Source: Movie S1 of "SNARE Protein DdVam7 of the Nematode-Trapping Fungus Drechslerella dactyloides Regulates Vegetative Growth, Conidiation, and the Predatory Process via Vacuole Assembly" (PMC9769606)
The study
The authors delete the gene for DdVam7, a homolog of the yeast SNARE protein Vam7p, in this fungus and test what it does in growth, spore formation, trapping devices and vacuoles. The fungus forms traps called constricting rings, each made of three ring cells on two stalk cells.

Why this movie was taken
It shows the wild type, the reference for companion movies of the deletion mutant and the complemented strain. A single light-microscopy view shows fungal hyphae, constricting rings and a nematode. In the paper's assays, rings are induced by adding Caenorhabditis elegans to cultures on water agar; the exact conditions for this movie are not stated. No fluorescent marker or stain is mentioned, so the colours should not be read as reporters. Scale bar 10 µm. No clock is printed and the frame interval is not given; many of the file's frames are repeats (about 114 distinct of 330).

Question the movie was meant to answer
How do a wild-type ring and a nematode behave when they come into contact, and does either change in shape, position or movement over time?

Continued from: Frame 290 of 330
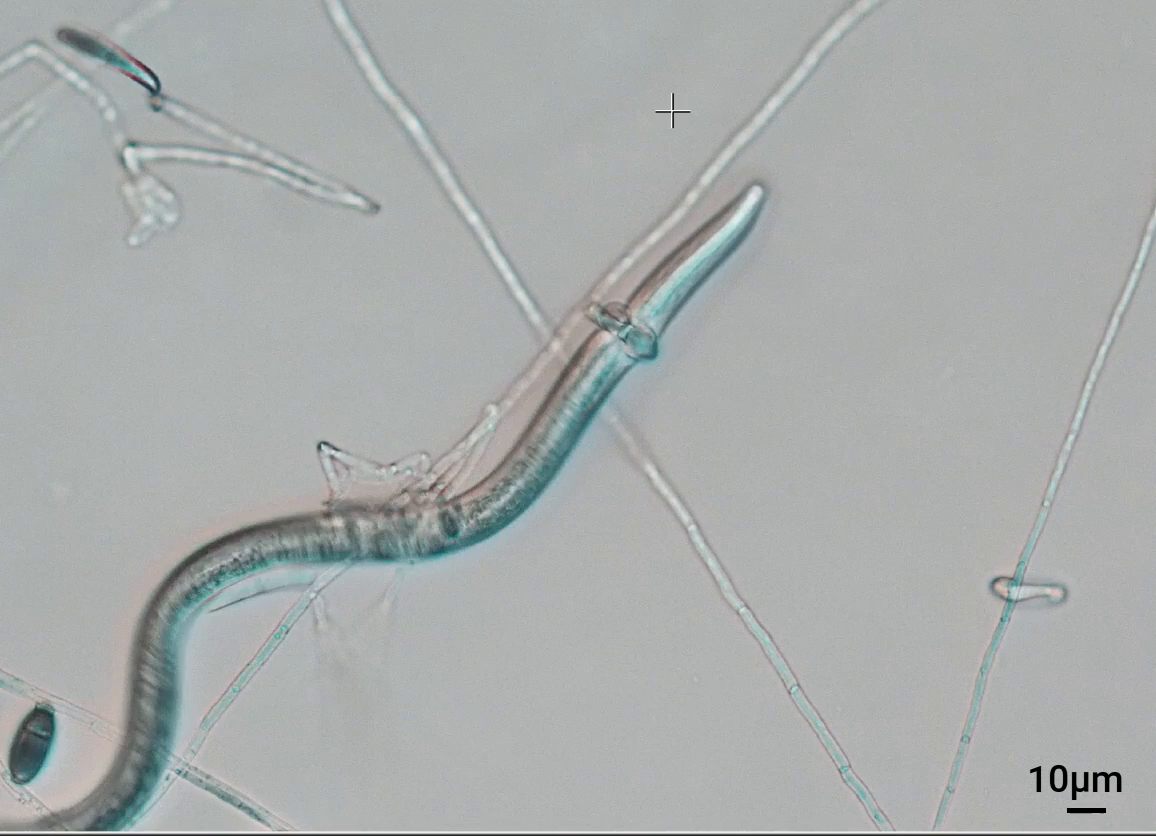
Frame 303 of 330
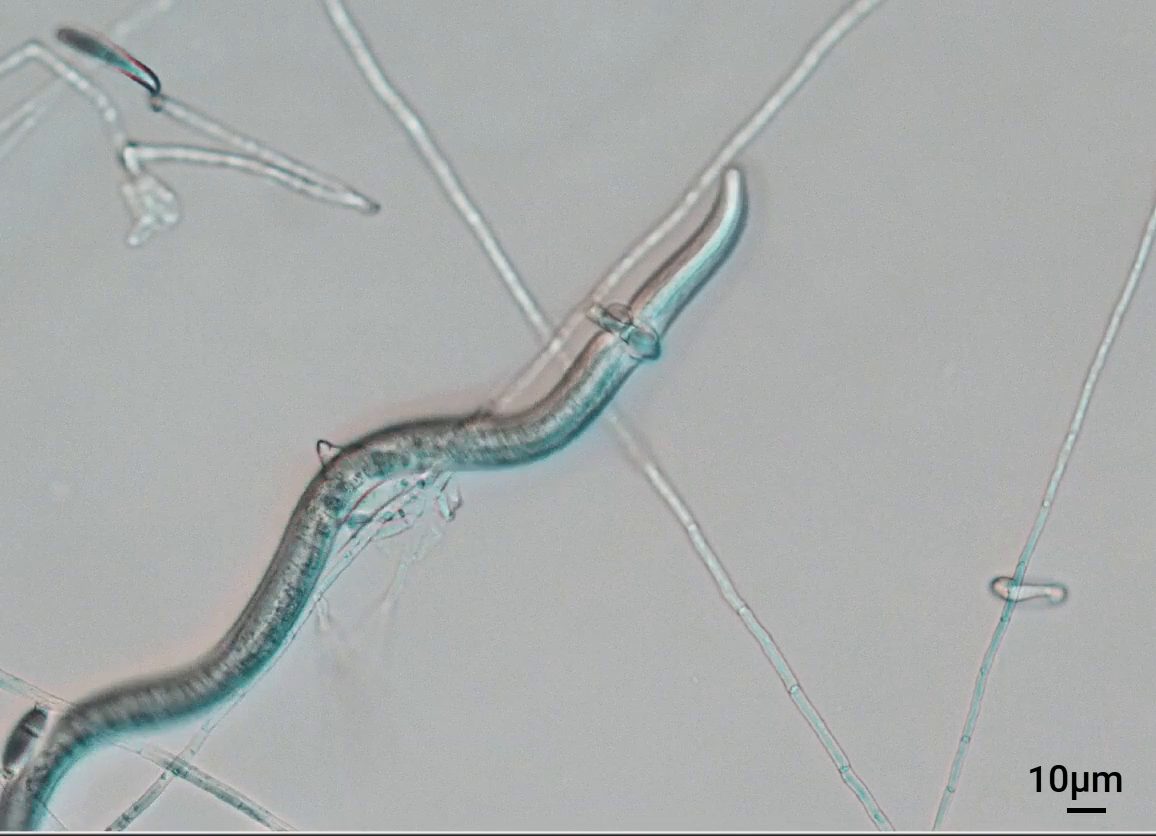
The nematode keeps pressing its backing-out wave against the ring, and a slight bend now appears ahead of it, but the animal still cannot withdraw. Through about frame 300 the nearer rear curve creeps roughly 10 µm toward the trap and the farther one about 15–20 µm, so the curves crowd together and the steps shrink. Body-wall muscle is probably still driving waves toward the leading end, against an anchor that prevents sliding. The much tighter S and stronger front hook in the last image are out of sequence in the file, so they do not mark a sudden finish to the stroke.

The front end starts curving toward the hypha near its tip, to the same side as the segment just behind the ring. This is the pattern expected if the wave crosses the trap, so a complete block of bending looks less likely, though both ends could flex separately.

About 50 µm still lies beyond the ring, which shifts less than 1 µm. Its lobes remain thick and the stalk-side cuticle indented, consistent with held inflation. The empty ring is unchanged.

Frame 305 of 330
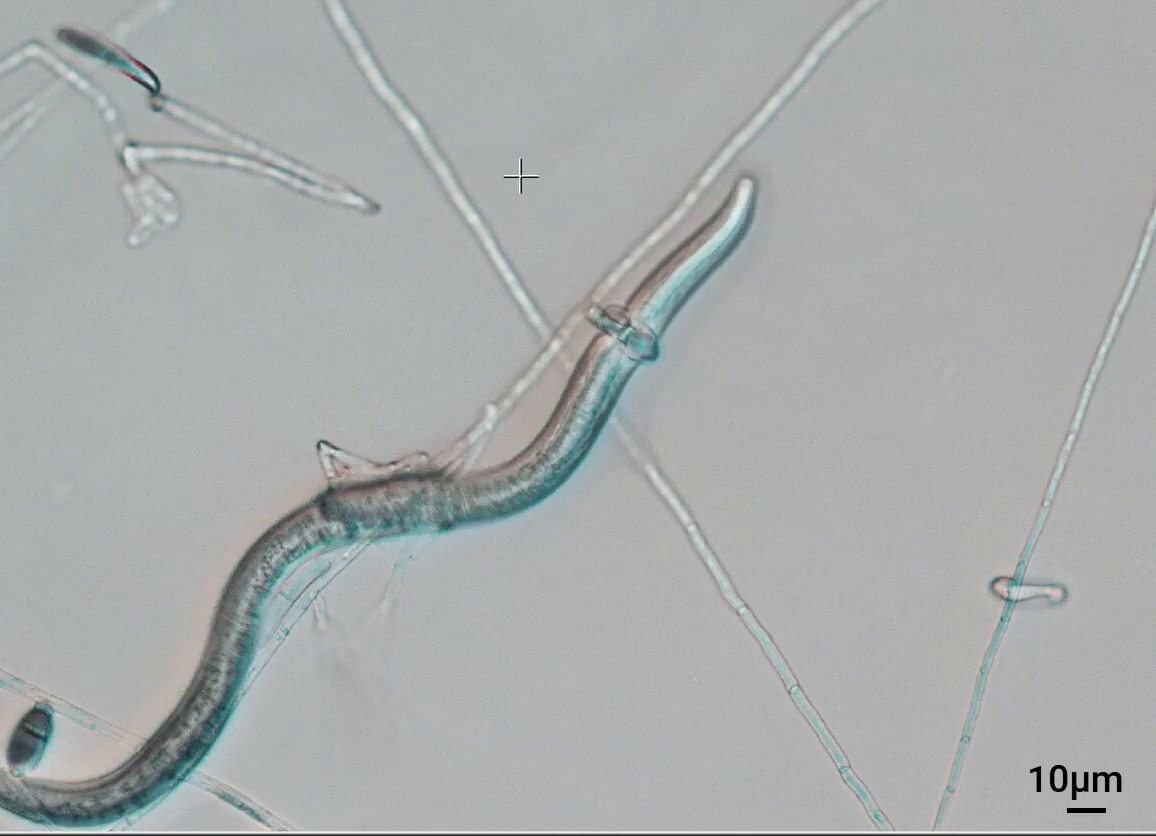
The nematode hardly changes, and the ring keeps hold of the front. Compared with the last in-sequence posture, the rear curves have moved only a few micrometres and the body still forms a deep arch just behind the trap, so the backing-out wave is slow here. The body has not sprung back: that impression comes only from comparing with the out-of-sequence image. Muscle therefore appears to be holding or slowly building the bend against the anchor.

The front end keeps a slight curve toward the hypha near its tip. About 50 µm still lies beyond the trap, which shifts less than 1 µm. Its lobes stay thick and the stalk-side cuticle stays indented, consistent with held inflation, and the empty ring is unchanged.

The septate, conidium-like body stays in place in the hollow beside the worm.

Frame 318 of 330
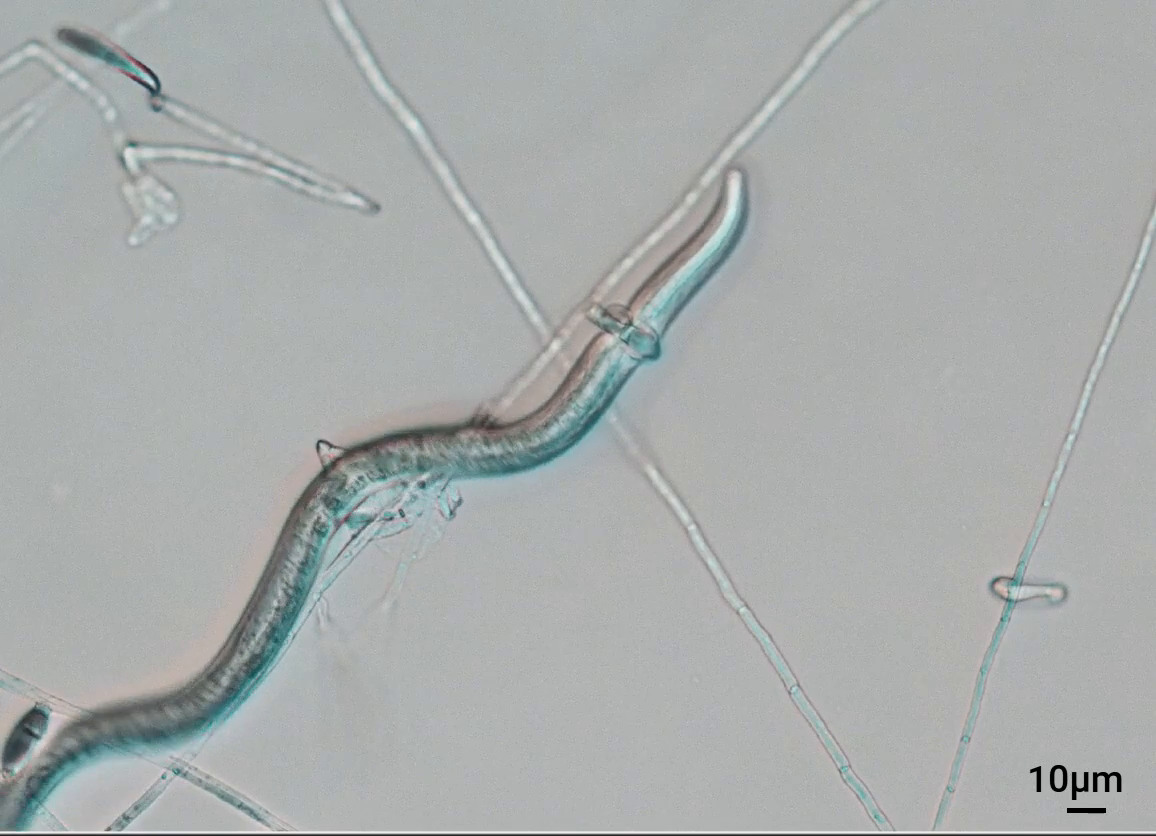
The nematode's backing-out wave quickens again, and the ring keeps it from withdrawing. The bends travel toward the trap in small steps, with a quicker final shift that blurs the far rear. The arch nearest the ring moves only about 10 µm and the next curve some 20 µm, while a new opposite bend enters behind them. Rear curves therefore crowd toward the anchored end, probably because body-wall muscle keeps generating waves that cannot become backward sliding.

The front end changes little until late, when its tip curves about 4 µm toward the hypha, matching the side of the arch behind the ring. This again suggests that bending can cross the trap with a delay, and shows that the held end is not paralysed.

About 50 µm still lies beyond the ring, which shifts less than 1 µm. Its lobes stay thick and the stalk-side cuticle stays indented, consistent with held inflation, and the empty ring is unchanged.

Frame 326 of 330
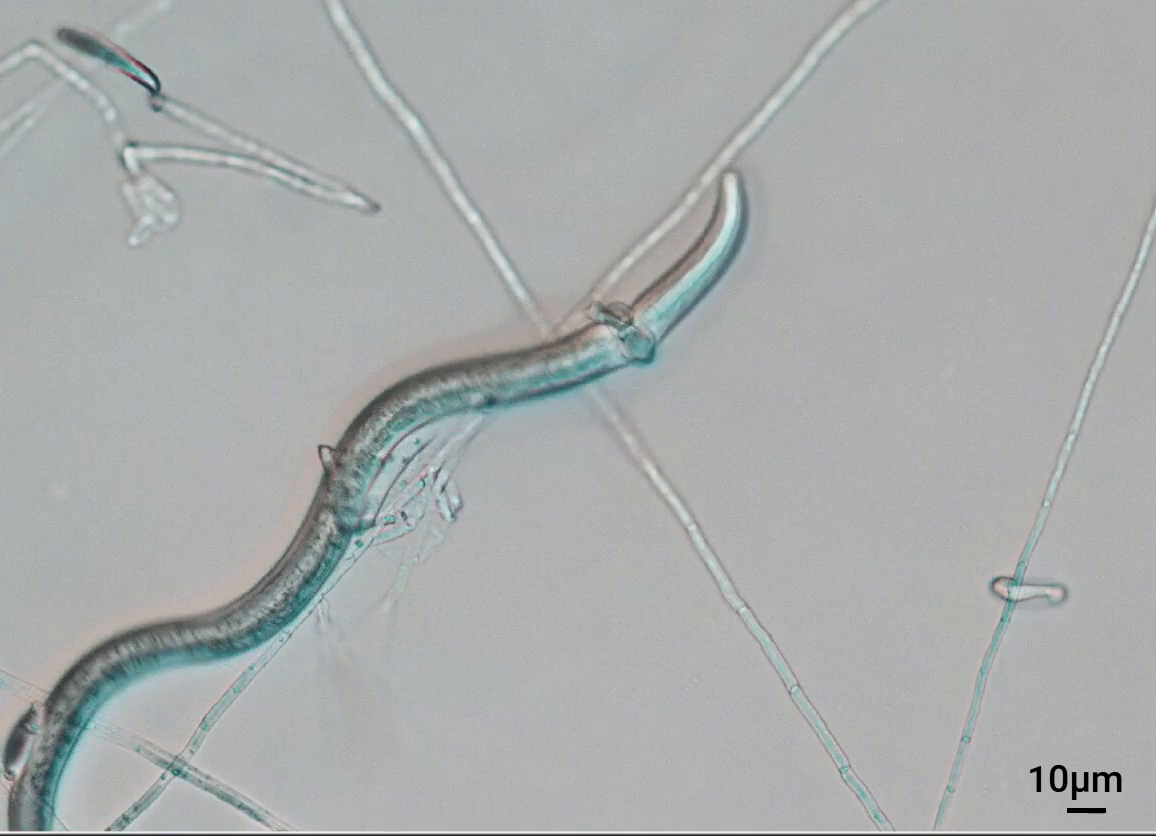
The nematode continues the same backing-out stroke, and the ring still prevents withdrawal. The rear curves travel about 20–30 µm toward the trap in steady steps. Then the segment just behind the ring blurs and swings quickly across the hypha, so its arch opens and the body there is nearly straight. Body-wall muscle is probably still sending waves toward the leading end, with the fixed trap turning them into sideways swing.

As that arch disappears behind the ring, the front end changes from a bend near its tip to a smooth curve along its whole length, on the same side. This further supports bending that passes through the trap, though the two ends could also flex separately. The body now turns sharply at the ring, consistent with a firm grip.

About 50 µm still lies beyond the ring, which shifts less than 1 µm. Its lobes stay thick and the cuticle still dips inward on the stalk side, while the outer lobe hides the other. The animal remains held but active, and the empty ring is unchanged.

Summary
*D. dactyloides* catches prey with a ring of three cells that can swell inward; in related work, touch on the inner wall triggers expansion within about 0.1–1 s (PMC10651832). From frame 1 to about frame 100, a living nematode already threaded through a ring bends repeatedly while the ring cells stay slender. Its waves run back from the tip and then carry it deeper, so the body beyond the ring grows from about 30 to nearly 50 µm by frame 141 and about 55 µm by frame 171. Around frames 171–174 the ring cell away from the stalk bulges, and a second cell, beside the stalk, rounds up near frame 181. The body jerks just after the first bulge, and from about frame 176 its bends travel the other way, toward the ring. The lobes stay thick through frame 326, the outer one about 8 µm across, and the cuticle dips inward by 3–4 µm on the stalk side. The worm keeps sending waves toward the trap without freeing itself; about 50 µm stays beyond the ring. It is held but neither paralysed nor visibly invaded. Apparent sudden jumps and recoils at frames 219, 245, 267 and 303 are images out of sequence, not behaviour. Real time is unknown because no frame interval is given.

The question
The movie answers it largely. The wild-type ring changes from slender (through about frame 169) to thick and lobed (frames 174–184), and stays that way. The nematode changes from crawling deeper to backing-out waves without progress, its position in the ring almost fixed. Stepwise, lasting thickening, an indented cuticle and lost sliding together support inflation and capture far better than ring tilt does. The first contact is not shown, and the outer lobe hides the cuticle on one side. Without the mutant and complemented strain, this movie cannot show what DdVam7 does.

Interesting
First, the ring tolerated bending and sliding before it fired, and its cells then appeared to swell one after another. It may need a pressure threshold, repeated stimulation or a thicker part of the body, and the signal may pass from cell to cell. I am confident of the delay, moderately sure of the order and unsure of the cause. Pressing single ring cells with a calibrated microneedle during high-speed imaging would test this.

Second, the wave direction reversed as the ring fired, with the first bulge slightly before the jerk, and bending later appeared beyond the ring (frames 295–326). Squeezing may trigger reversal while neuromuscular coupling across the ring survives. I am confident of the wave direction, but head identity is only probable and the two ends could flex separately. Imaging the whole worm with calcium reporters in motor neurons and muscle would test both points.

Third, the empty ring on another hypha stayed slender throughout, so firing may be confined to the touched ring. Confidence is low with one distant control. Stimulating one of two rings on the same hypha while imaging calcium in both would test whether the signal spreads.

